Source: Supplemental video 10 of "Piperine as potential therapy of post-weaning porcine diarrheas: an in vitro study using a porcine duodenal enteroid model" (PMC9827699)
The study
The authors grow enteroids from duodenal crypts of weaned piglets and use them to test how piperine, a black pepper alkaloid, affects processes linked to post-weaning diarrhea: oxidative stress, inflammation, barrier leakage and fluid secretion.

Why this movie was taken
It is one condition of a 3D enteroid assay in which the area of each enteroid is measured as a readout of fluid secretion. Enteroids in Matrigel in a 48-well plate were given 20 µM CFTRinh-172, an inhibitor of the CFTR chloride channel, for 1 h before 100 nM STa, the heat-stable E. coli enterotoxin, was added. Companion movies show vehicle, STa alone, and STa with GlyH-101, piperine or DIDS. Single greyscale panel, apparently transmitted light, with no fluorescent marker. Images were taken every 5 min on a Cytation 5; the printed clock (h:mm:ss) runs from 0:00:00 to 3:00:00. Scale bar 1000 µm.

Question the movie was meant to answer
Does the size of the enteroids change over 3 h with STa when CFTRinh-172 is present, and if so, how?

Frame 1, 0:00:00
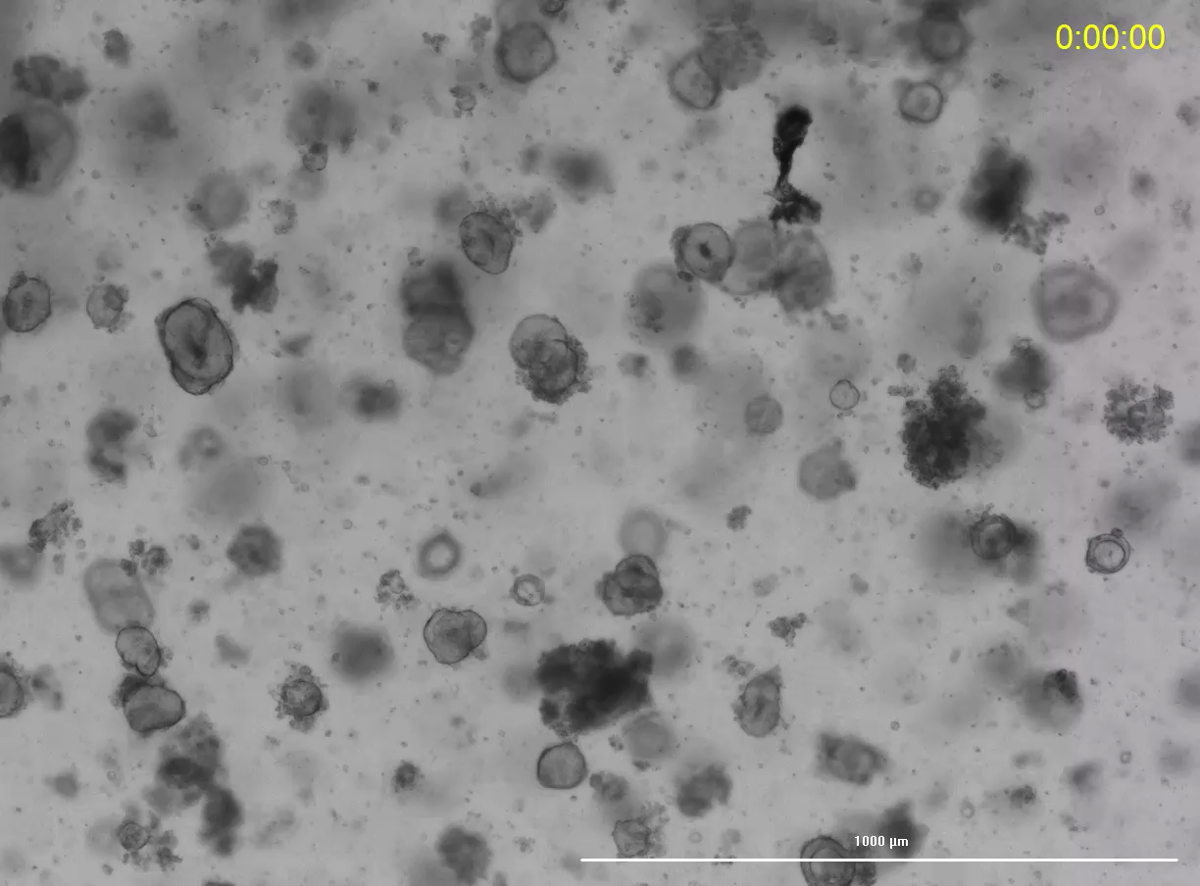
These are enteroids, hollow balls of duodenal epithelium grown from piglet crypts in Matrigel. Their basolateral side normally faces the gel and their apical side encloses a sealed lumen. STa is a small peptide that acts on apical guanylyl cyclase C, so from the medium it presumably has to cross the epithelium first. In intestinal epithelium generally, the resulting cGMP opens apical CFTR through PKGII, and also through PKA when cGMP restrains cAMP breakdown. Chloride loaded by basolateral NKCC1 then leaves into the lumen, and sodium and water follow. Because the fluid is trapped, the enteroid swells. CFTRinh-172 should blunt this if CFTR is the main exit route, although its potency differs between species' CFTRs and other chloride channels could contribute.

At the start, the culture is mixed. Many enteroids are closed, rounded cysts, roughly 50 to 150 µm across, with thin to moderately thick walls and few obvious buds, so they already hold some lumenal fluid. Dark material inside several is probably shed cells, and the ragged dark clumps are probably dying or disaggregated tissue that may not swell. Others are blurred because they lie at different depths, so their outlines are less reliable. One frame cannot show whether secretion has begun.

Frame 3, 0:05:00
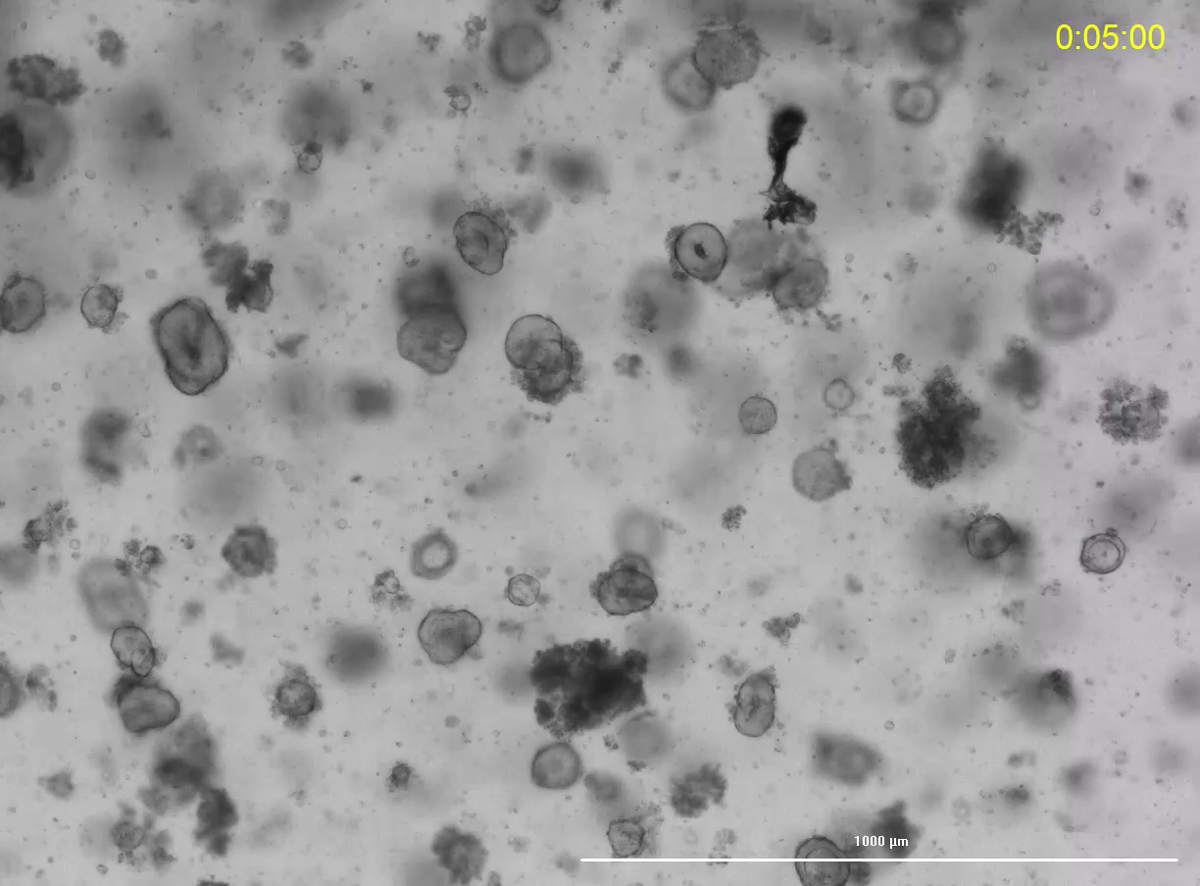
The enteroids have not measurably swollen or shrunk in the first 5 min. Well-focused cysts, including the large thick-walled oval one and the rounder one with a dark lumenal core, keep essentially the same diameter, wall and lumenal contents. The focal plane has shifted, so some cysts now show sharp rims and others have blurred; these apparent outline changes should not be read as fluid movement.

This fits CFTR block, but it does not yet demonstrate it. Even without an inhibitor, STa probably needs time to diffuse through Matrigel and reach apical guanylyl cyclase C, and cGMP signalling and ion transport must then move enough water to widen a sealed cyst. A rise in lumen volume of 10% would widen a sphere by only about 3%, so early secretion could be hidden here. The cysts also show no sudden collapse, so their epithelium is still holding the fluid they started with.

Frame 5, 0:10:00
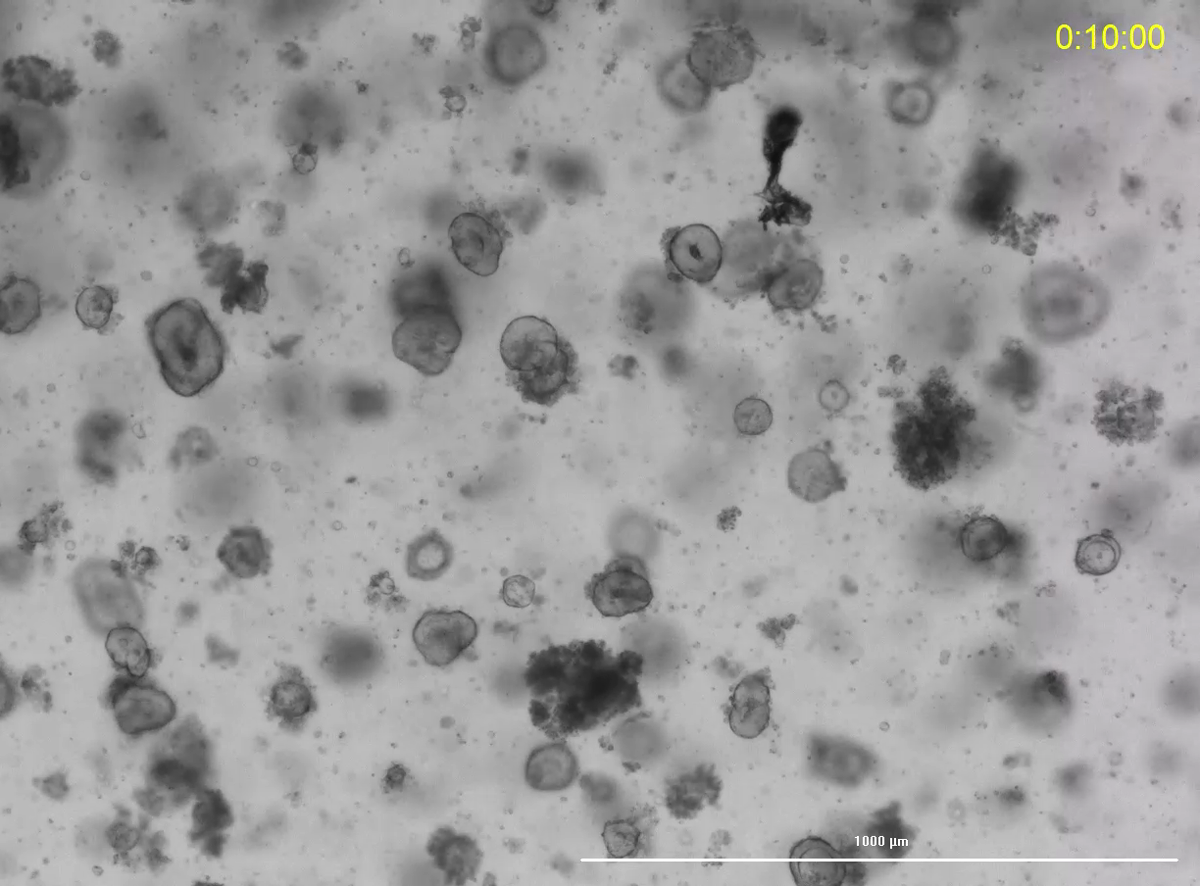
The enteroids still show no resolvable net gain or loss of lumenal fluid after 10 min with STa. The thick-walled oval cyst, the cyst with the dark lumenal core and the small thin-walled spheres keep their diameters to within what can be judged by eye. The dark core has not moved away from the surrounding epithelium, and the wall has not visibly thinned, as it might if fluid were stretching it. The whole culture shifts together by a few micrometres, ragged clumps included, so this is stage or gel drift and not a response of the epithelium.

Chloride secretion is therefore either still too slow to widen these cysts or is being held down by CFTRinh-172. The lag before a secretory response could look the same, so this interval does not separate the two. The closed outlines persist, so there is no sign that the inhibitor or toxin has made the epithelium leak.

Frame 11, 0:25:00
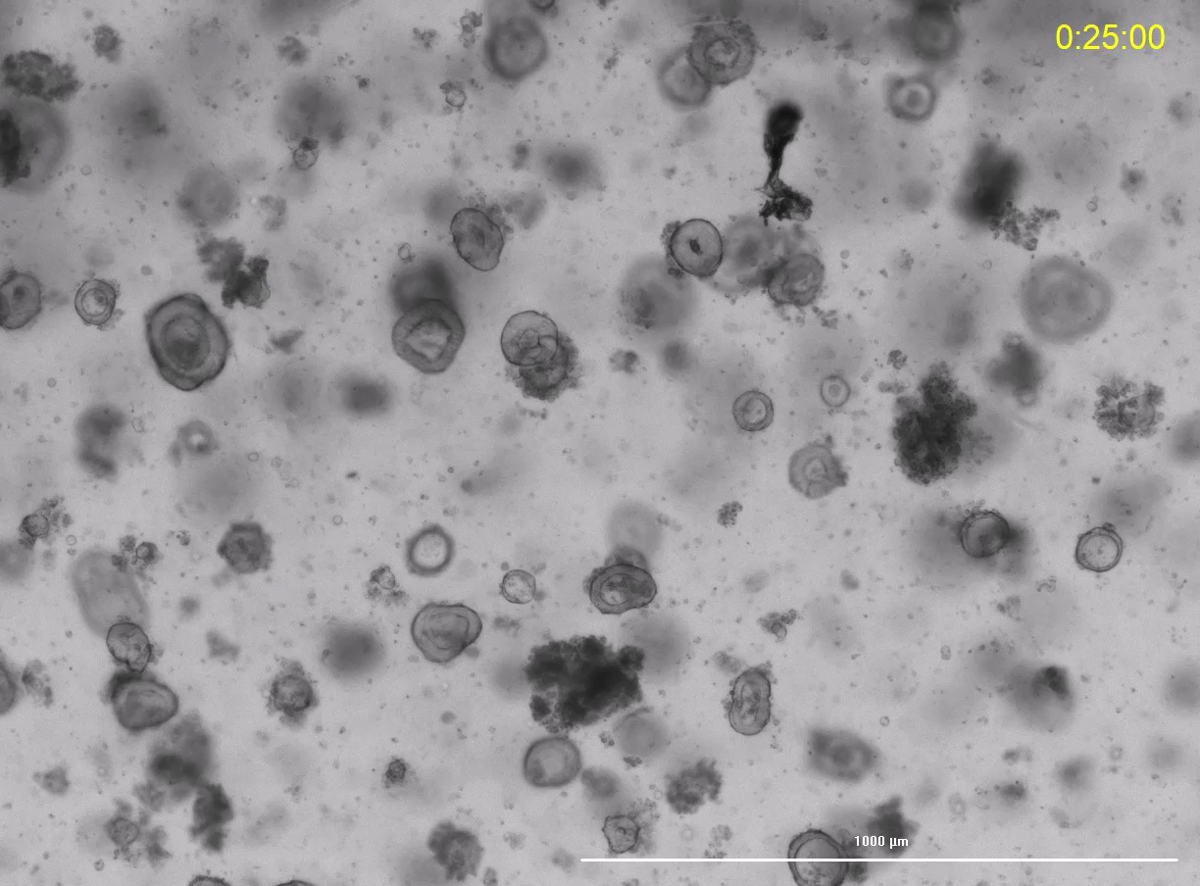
Several enteroids have begun to take in fluid, so net secretion is starting despite CFTRinh-172. The first sign comes by 0:15, when a rounded lumen opens in the thick-walled oval cyst and in a smaller cyst near it; the oval cyst's other neighbour opens a pale lumen by 0:20. By 0:25 the oval cyst is rounder, its short axis about a tenth longer and its long axis unchanged, as expected when lumenal pressure rounds out a flexible epithelium. Most other enteroids widen by about 5% since 0:10, the irregular thin-walled cyst by about 9%. A 5% gain means roughly 15% more total volume. The ragged clumps keep their size, so the gel is not simply expanding.

The response is uneven: the cyst with the dark core does not change, perhaps because it received less toxin or has fewer responsive cells.

This favours the earlier quiet period being a lag, not complete block. Enteroids in the companion vehicle well keep their size over the same time, so spontaneous filling is unlikely. Chloride may be leaving through incompletely inhibited CFTR or another channel; cGMP inhibition of NHE3, which reduces sodium absorption (PMC9276936), could add to fluid retention.

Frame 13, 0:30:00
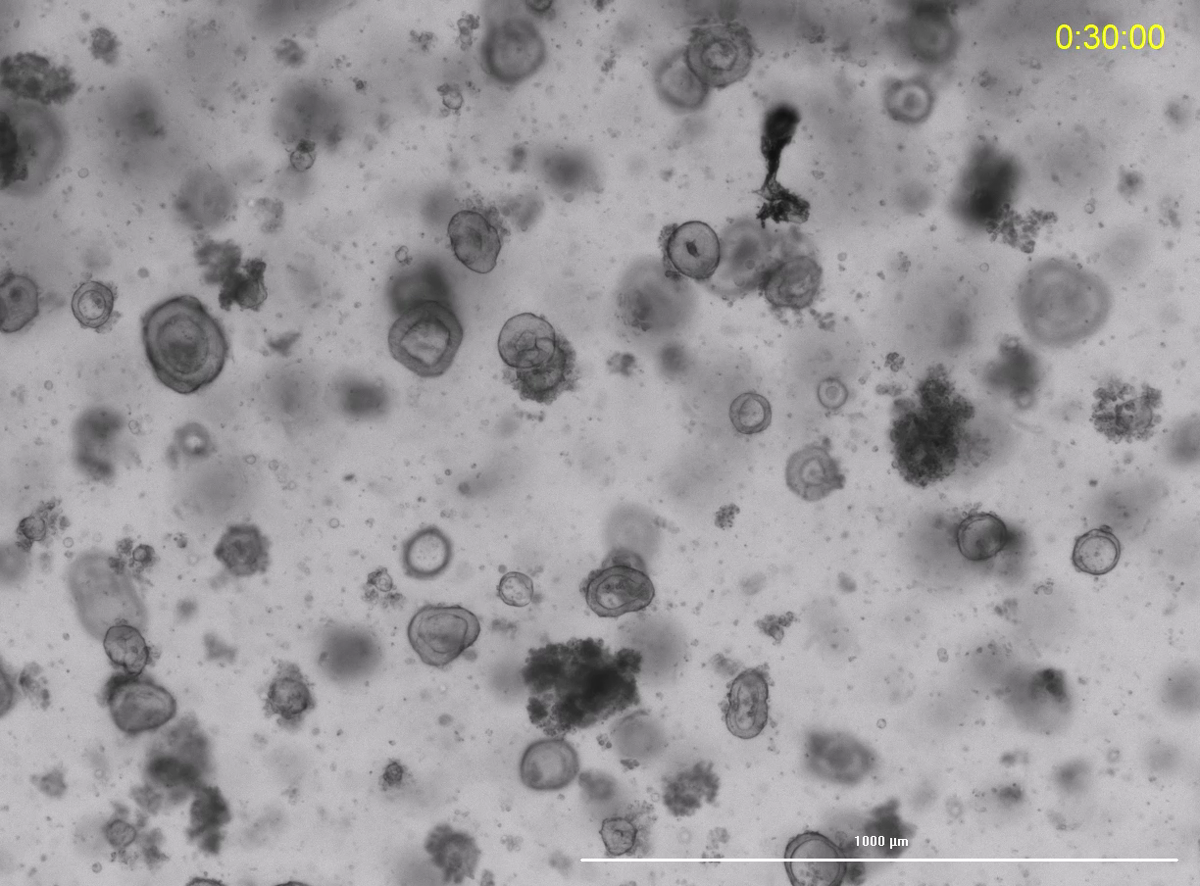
The responsive enteroids keep the fluid they gained and are probably still filling, but slowly. In the neighbour of the thick-walled oval cyst, the pale lumen looks slightly wider and clearer inside a nearly unchanged outer rim. The oval cyst itself stays rounded and widens by no more than a few percent, near the limit of what can be judged by eye. The small thin-walled spheres and the cyst with the dark core show no clear gain, and the ragged clumps keep their size.

Since the lumens stay open, the earlier filling looks like sustained fluid retention, with focus a less likely explanation. Because volume rises with the cube of diameter, even a 2% widening would mean about 6% more total volume, so modest secretion could continue almost unseen. Slow filling would fit partial CFTR block with residual chloride exit, or reduced sodium absorption, but this movie alone cannot separate them. No cyst collapses, so the epithelium still seals its lumen.

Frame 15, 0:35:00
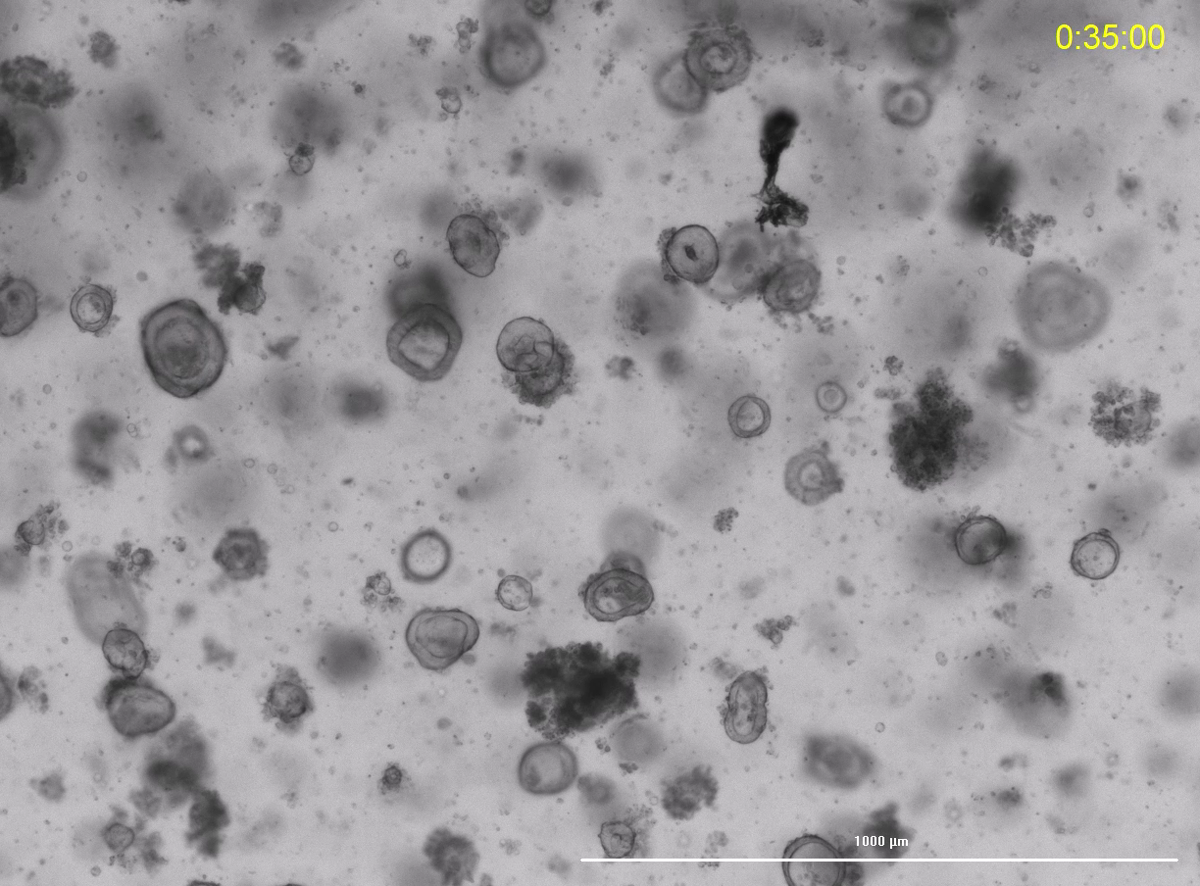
The enteroids go on filling between 0:30 and 0:35, slowly but almost in step. Nearly every well-outlined cyst widens by 1 to 2%, too little to notice in any single one but consistent across the culture: the thick-walled oval cyst gains about 1%, its neighbour and the small spheres about 2%, and the thin-walled ring-shaped cyst about 4%. The lumens keep widening inside their walls, and the elongated cyst with lumenal debris lengthens slightly. The whole culture, ragged clumps included, moves together by several micrometres, so that displacement is gel or stage drift.

A 2% wider sphere holds about 6% more total volume, so fluid entry still clearly exceeds absorption and leakage, and the pace matches the previous intervals. This is steady secretion and not a stalled response in which lumens merely keep what they took in. It fits chloride still leaving through partly blocked CFTR or another channel, with reduced sodium uptake as a possible helper; the movie does not separate these. No lumen collapses, so the epithelium remains sealed.

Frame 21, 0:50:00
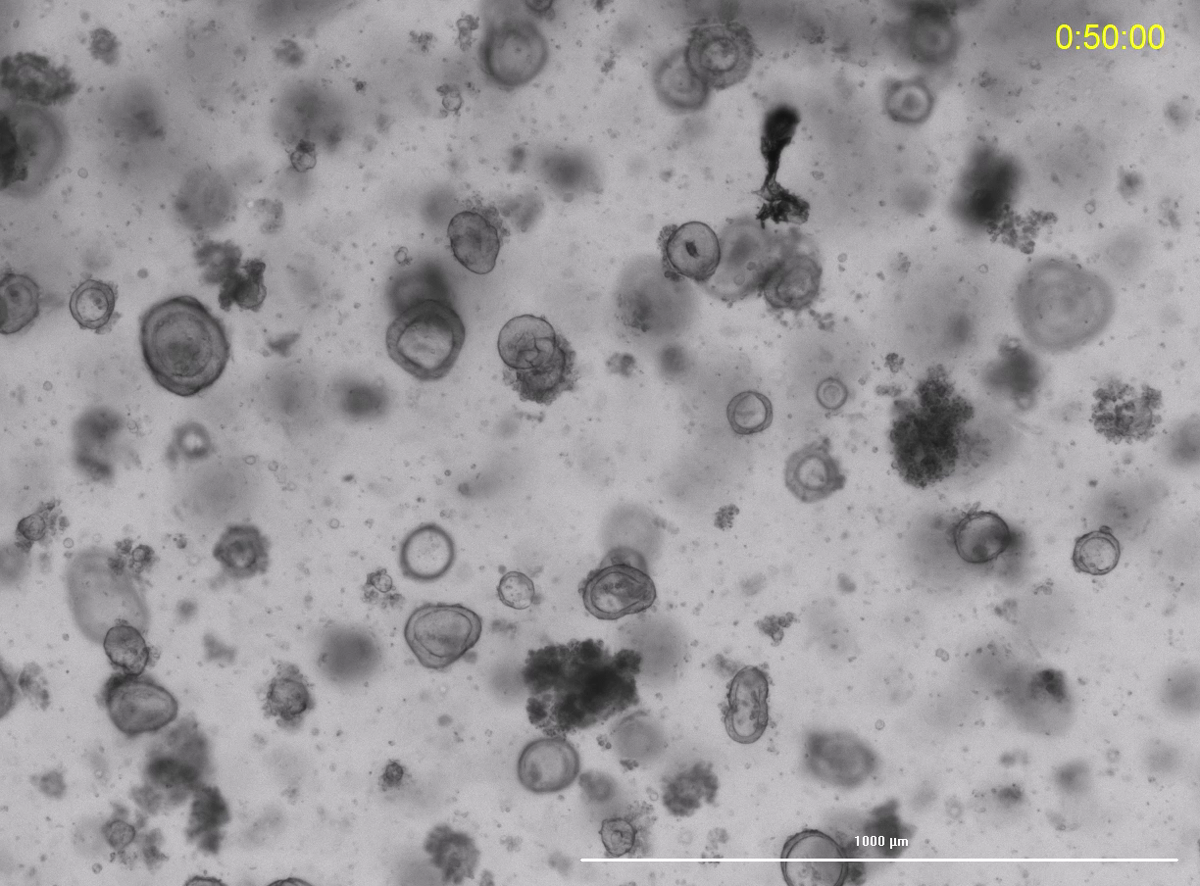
Most enteroids keep filling steadily between 0:35 and 0:50. The thin-walled ring-shaped cyst and the cyst lying over a dark, blurred enteroid widen most, by about 7%. The elongated cyst with debris lengthens by about 5%, and the irregular thin-walled cyst widens similarly. The thick-walled oval cyst's neighbour, the small sphere with a clear lumen and a large out-of-focus cyst gain 3 to 4%, the oval cyst about 2%. The ragged clumps keep their size, so gel expansion or a change of scale is unlikely. A 4% wider sphere holds about 12% more total volume, so these small changes represent real fluid uptake.

The cyst with the dark core still barely changes. A small ring-walled cyst near the one over the dark enteroid goes the other way after 0:40, narrowing by about 5%, probably a small local leak; the rest stay sealed and keep their walls intact.

CFTRinh-172 has therefore not abolished net filling. Vehicle-treated enteroids do not fill over this period, so STa is probably driving it, with chloride leaving through residual CFTR or another channel, or sodium absorption being reduced.

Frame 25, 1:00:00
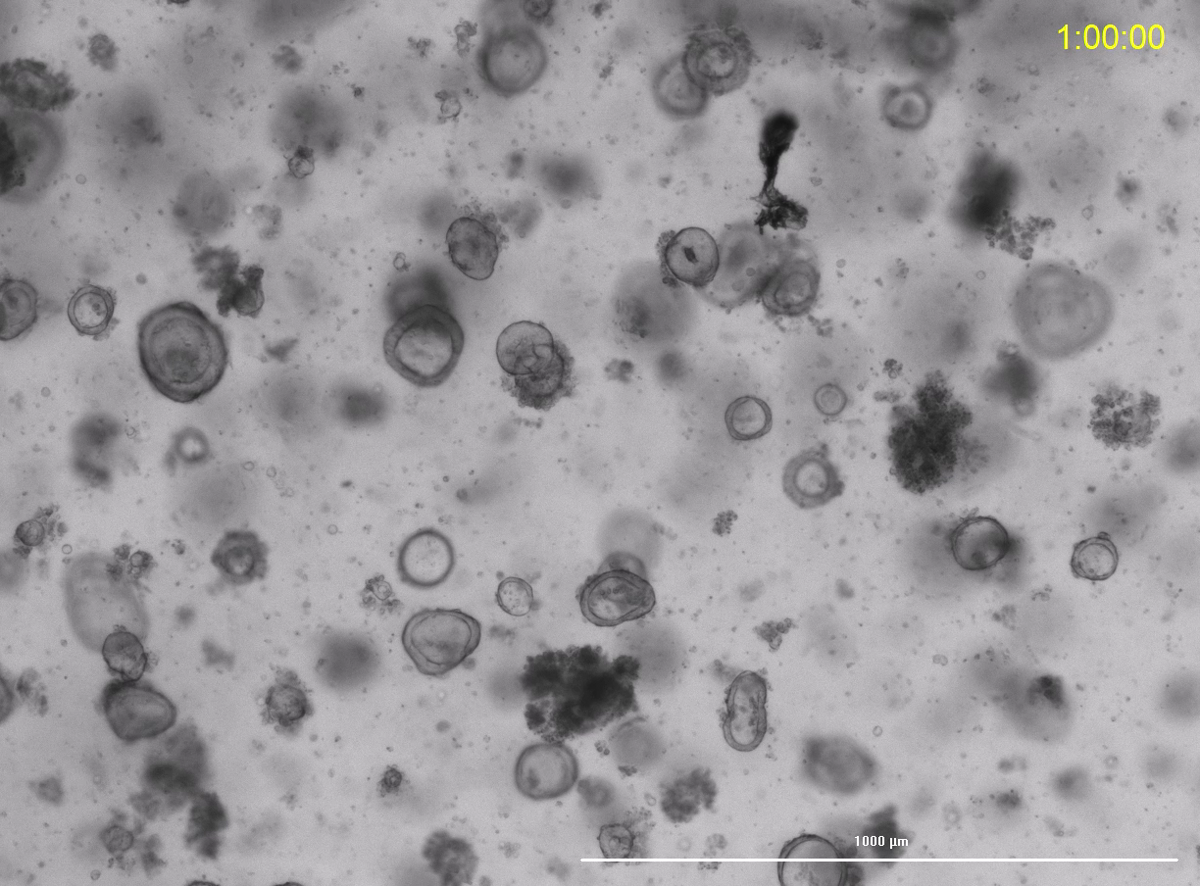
Fluid is still entering the responsive enteroids slowly, an hour after STa was added. The thin-walled ring-shaped cyst, the cyst over the dark, blurred enteroid and the thin-walled cyst beside the large dark clump widen by roughly 4 to 5% in 10 min. The elongated cyst with lumenal debris lengthens by about 3%, and the small sphere with a clear lumen widens by about 2%. The thick-walled oval cyst and its neighbour gain 1 to 2%, and the cyst with the dark core stays the same. The ragged clumps keep their size while the whole culture drifts together.

The typical gain, just under 1% in diameter per 5 min, is a little slower than in the first half hour of filling, with no surge or plateau. That fits a small, persistent imbalance between ion secretion and absorption, probably sustained by residual CFTR or another chloride exit, or by reduced sodium uptake. A stretched wall may also begin to resist. The larger gains in thin-walled cysts may reflect more compliant walls as well as stronger secretion. No cyst collapses in this interval.

